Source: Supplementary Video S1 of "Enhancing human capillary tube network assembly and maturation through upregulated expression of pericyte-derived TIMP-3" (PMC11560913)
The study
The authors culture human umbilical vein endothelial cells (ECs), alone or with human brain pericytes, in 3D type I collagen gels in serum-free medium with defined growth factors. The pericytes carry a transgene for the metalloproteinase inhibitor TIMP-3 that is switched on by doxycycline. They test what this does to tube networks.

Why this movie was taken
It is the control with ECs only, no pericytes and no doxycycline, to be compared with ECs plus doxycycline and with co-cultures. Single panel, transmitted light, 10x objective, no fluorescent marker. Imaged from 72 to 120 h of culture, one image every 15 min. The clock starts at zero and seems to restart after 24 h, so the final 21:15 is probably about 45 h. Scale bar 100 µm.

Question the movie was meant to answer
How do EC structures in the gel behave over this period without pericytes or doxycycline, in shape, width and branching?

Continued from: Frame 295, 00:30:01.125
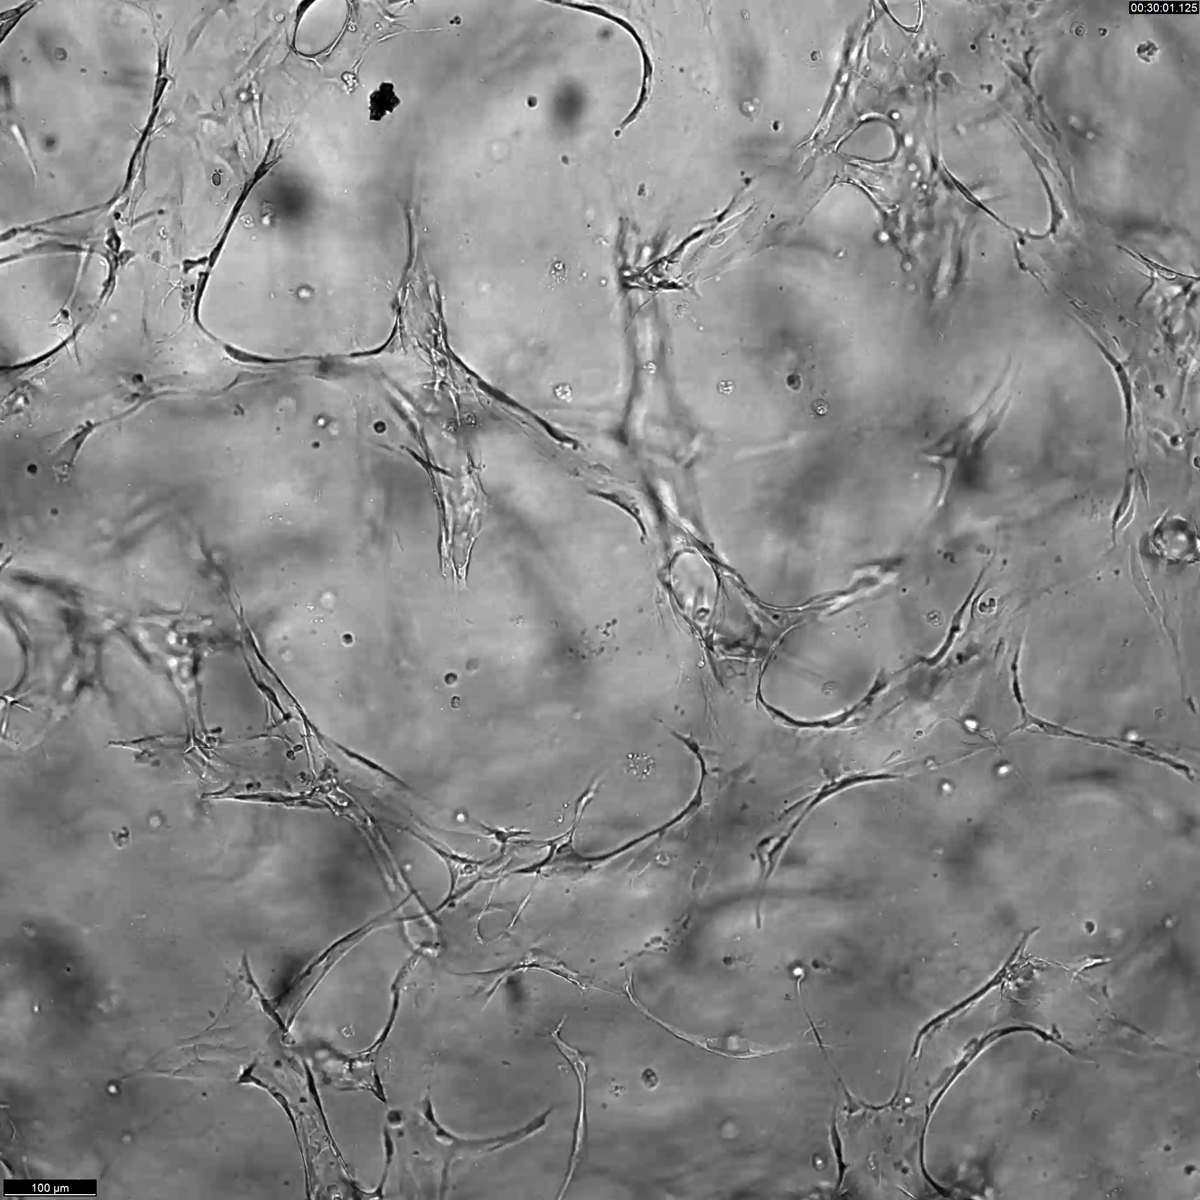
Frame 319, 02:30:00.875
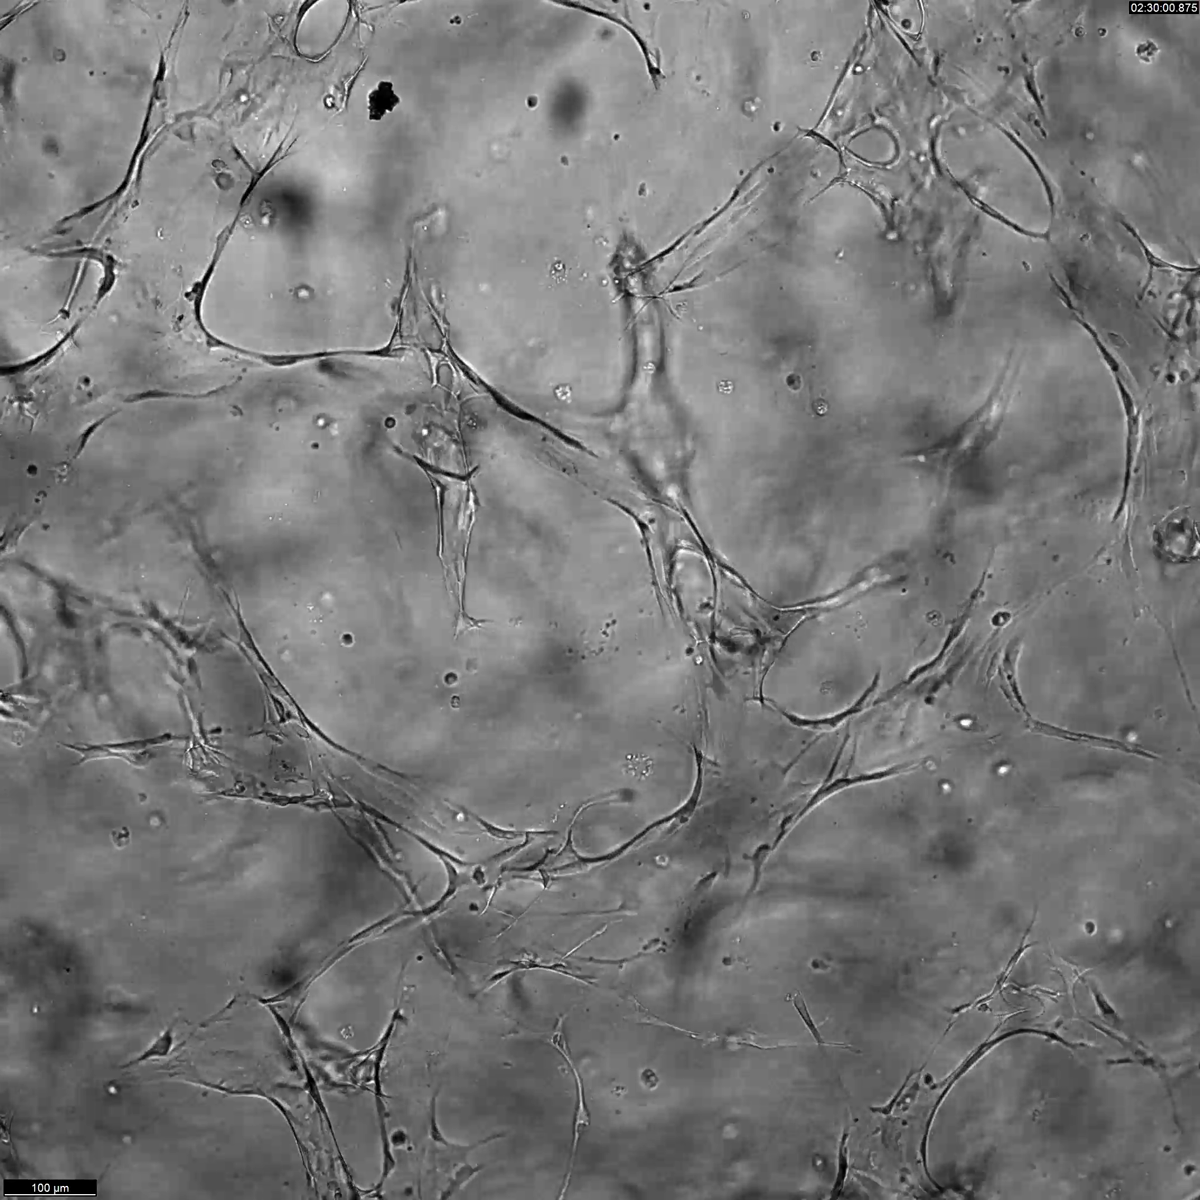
The ECs reverse the last shape change. In the close-up, the upright cord's blunt end sends a fine process down by about 01:30, then tapers into a splayed foot, ending roughly 50 µm farther on. Narrowing with re-extension supports my earlier view that its widening came mainly from cell shortening, not a growing lumen; protrusion probably re-grips collagen or the old tunnel. The strand on its left flank becomes a lasting crossbar bowed across the cord, as if under tension. Above, the cord's upper tip draws in and leaves a pale bulb, perhaps membrane or a defocused cell.

Late on, the process from the far left that had held onto the upper-left junction frees its end. At upper right, an open loop becomes a smooth oval over 100 µm long, though it could be a gel-filled mesh. The braided cord's oval persists but narrows, and the broad U beneath and the lower-right V both open gaps. Local closure and loss still balance, without general widening.

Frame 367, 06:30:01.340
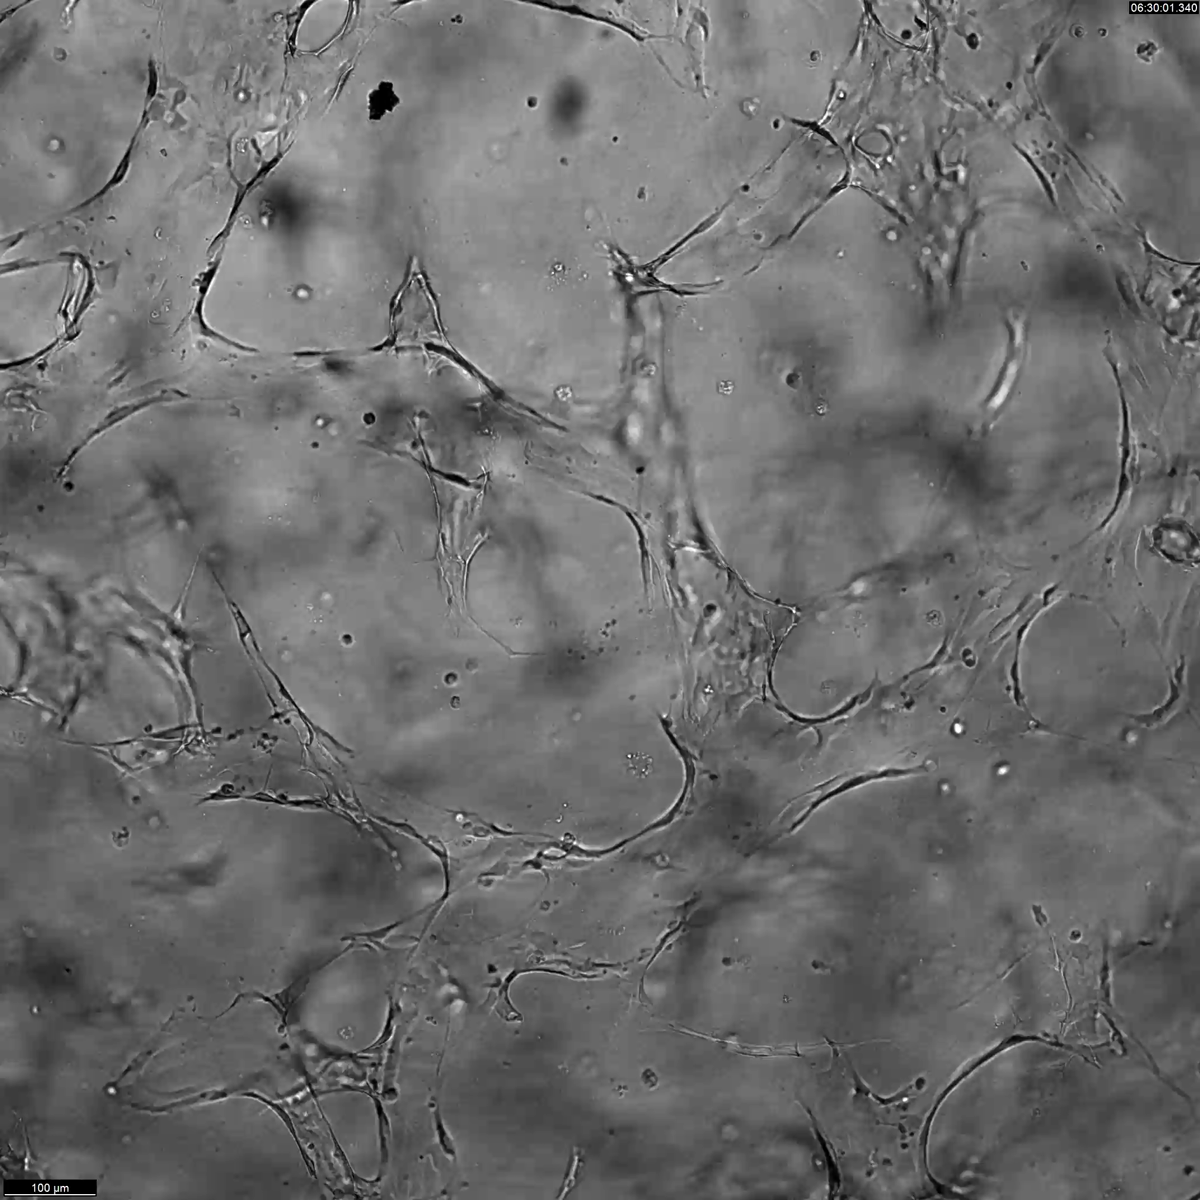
The ECs split the upright cord and remodel its two halves separately. In the close-up, the strands between the curved wall and the crossbar thin, and by about 05:00 have given way. The upper prongs then shorten and close into a small pointed arch on the wall. The lower half, still carrying its crossbar, draws up its splayed foot slightly, yet by 04:00 one toe has grown into a fine thread whose tip ends, by 06:30, roughly 60 µm beyond the foot's earlier edge. A tip that advances as the foot withdraws fits a process probing the collagen better than a retraction fibre. Opposing actomyosin pull on the weak middle link would explain the split.

The upper-right oval has opened into strands, so it was not a stable sealed lumen. The braided cord's oval also becomes a frayed, granular patch, which weakens the lumen reading again. ECs at far right curve around a large, incomplete ring, probably gel-filled. By contrast, facing walls separate at the upper-left junction, from about 105 to 125 µm, and in the right-hand tube, from about 71 to 81 µm. Two strands from the central tube to the upper-right junction also stand further apart, flanking a clear space about 60 µm wide. The main trunks therefore open while finer links between them break.

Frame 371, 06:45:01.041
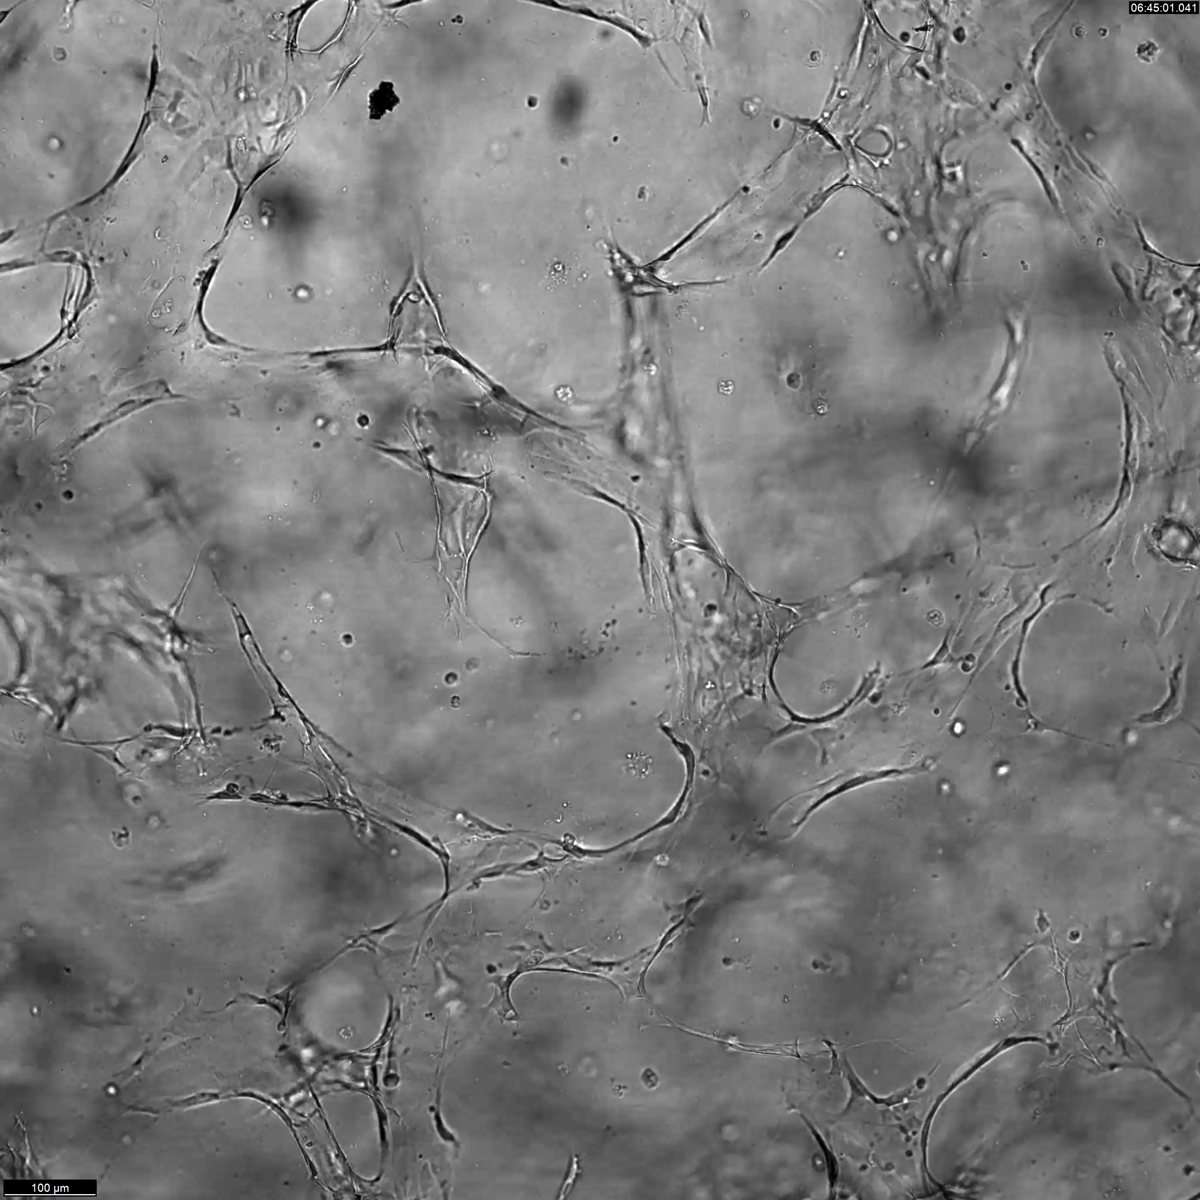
The ECs keep the two halves of the upright cord apart but tidy each one. In the close-up, two spiky prongs on the right of the lower half meet and form one smooth wall running from the crossbar to the foot, enclosing a tapering pocket roughly 50 µm across at its top. Probably the tips made contact and actomyosin tension straightened the join; the pocket could equally be gel, so it is not evidence of a lumen. The thread below keeps its bent course and its tip barely moves in these 15 minutes, so this probing process has probably paused. Above, the small arch dips slightly and trails a fine filament from its apex, while the curved wall beneath closes a gap.

At the central tube, the lower of the two strands from the upper-right junction lets go and ends in a tapered tip, so the clear space now has an open side. At lower left, the long arc gains a continuous strand to its neighbouring junction, but the round mesh below loses part of its left border. Links change hands without general widening.

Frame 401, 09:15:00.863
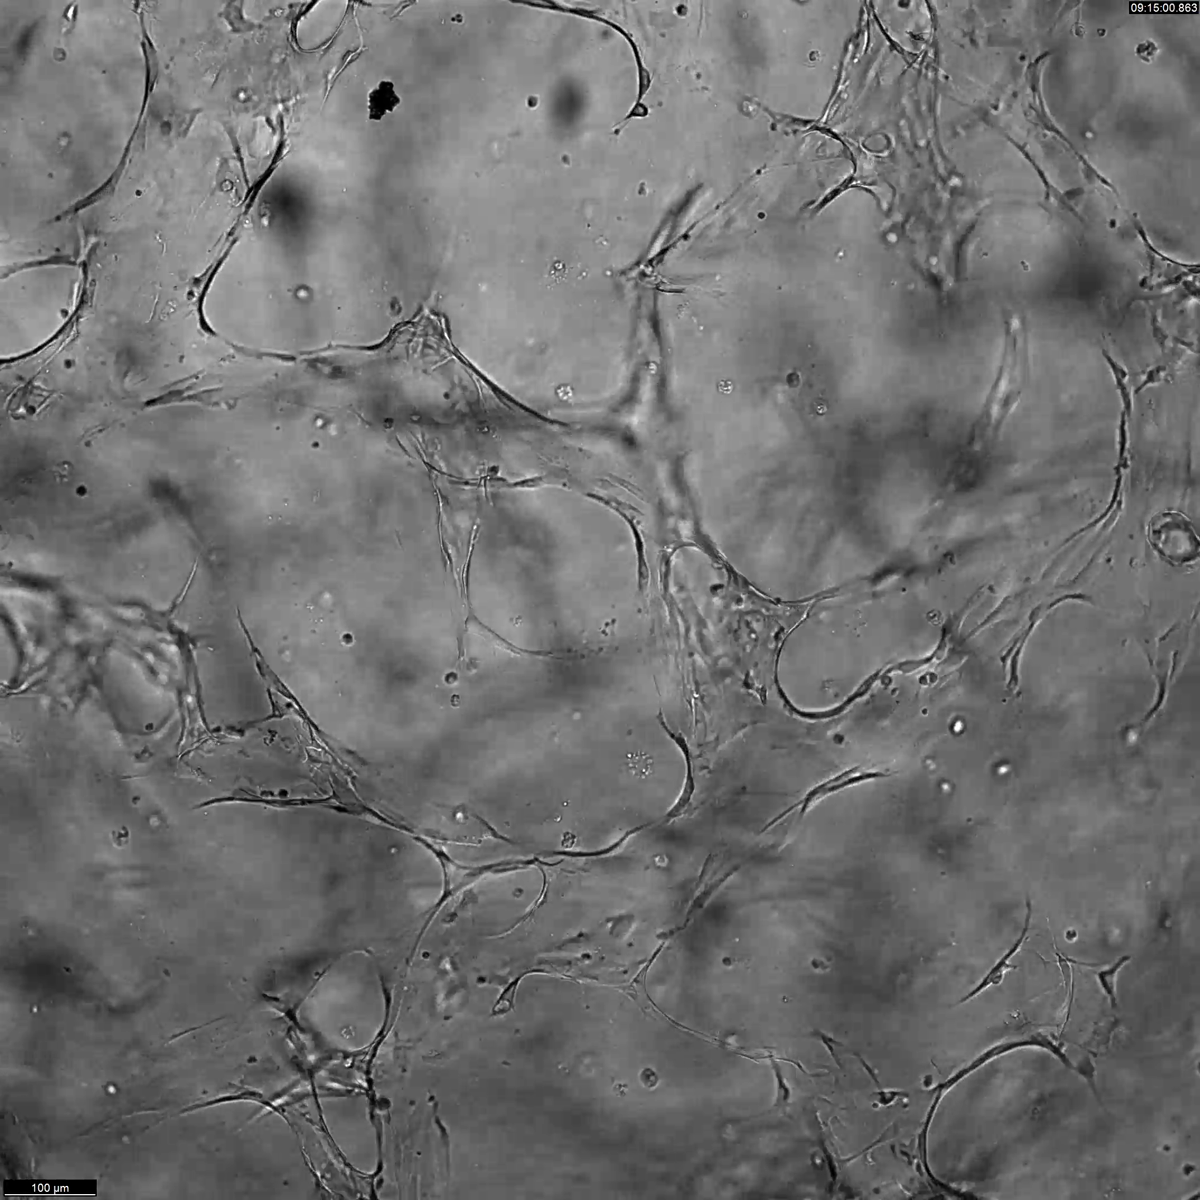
The ECs stretch the free lower half of the cord toward its neighbour and almost complete a longer arch. In the close-up, the crossbar extends its right end by roughly 60 µm toward the curved edge beside the braided cord. By 09:00-09:15 only a faint thread spans the last gap, so the contact is tentative at best. Probably the two tips follow a shared collagen path or matrix tunnel. The tapering pocket below narrows to two slender strands, which weakens any lumen reading. The side thread at the foot thickens, as if cytoplasm follows a process that has gained a hold, while the foot sends a second fine process straight down. The detached upper arch collapses into a crumpled bump on the wall.

The wall now runs smoothly into the central tube, which looks narrower, though it is partly defocused; its remaining strand to the upper-right junction thins and its top splays. Elsewhere, the broad U regains its right-hand link and a long cord reaches the lower-left mesh, but the far-right ring shrinks to separate fragments and the lower-right V breaks apart. Without pericytes, the ECs keep re-routing, while the spacing of the main trunk walls changes by only a few micrometres.

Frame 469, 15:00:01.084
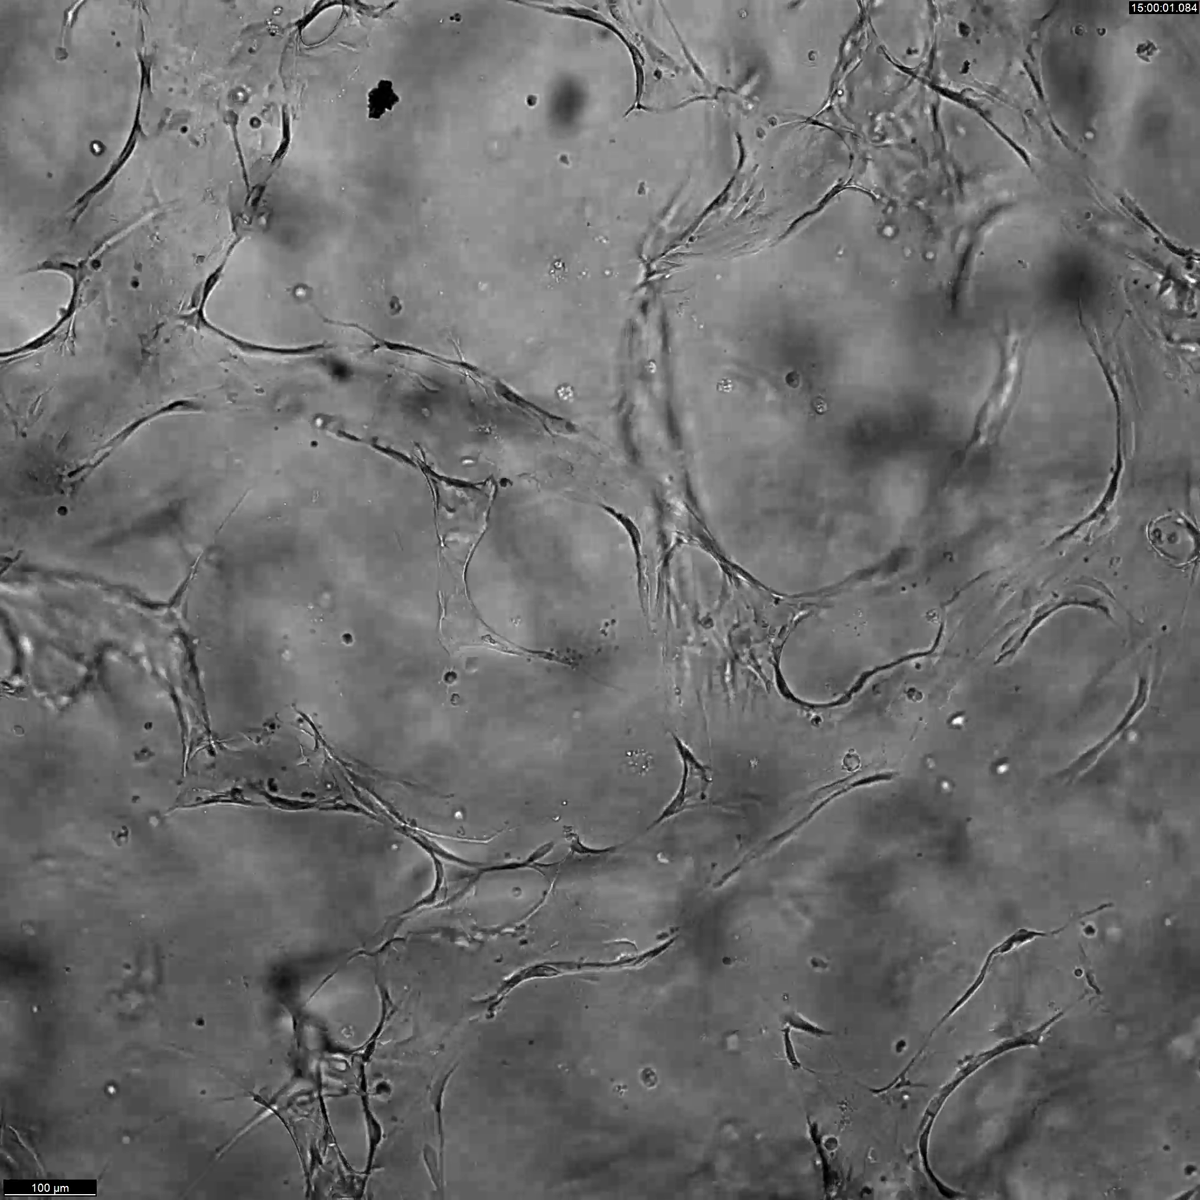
The ECs rebuild the two-sided corridor, now broader, while the near-arch of the last interval fails. In the close-up, the crossbar's right end pulls back from the edge beside the braided cord by about 09:45, probes out again by roughly 50 µm until 13:30 without reaching it, and withdraws after 14:00. From about 13:00 its left end extends by roughly 100 µm, probably along an old matrix tunnel, as if the cells had switched their leading end. The crumpled bump on the upper wall flattens into the wall's line, and upper and lower walls now stand about 130 µm apart at the former upright cord. An oval compartment between them appears and disappears, so it was no stable lumen. The strands below frame a two-walled column with a broader foot.

The central tube bows from about 25 to 45 µm wide late on, reversing its narrowing; lumen expansion is possible, though defocus persists. Its upper end regains two strands toward the upper-right junction, one meeting the long curved cord. The braided cord draws up, leaving comb-like fibres that suggest actomyosin retraction from collagen anchors. Below it, the long arc contracts to a triangular tip and the cord at the lower centre loses its right-hand branch. The upper-left junction widens further, from about 134 to 147 µm, and the right-hand tube by 5-10 µm.

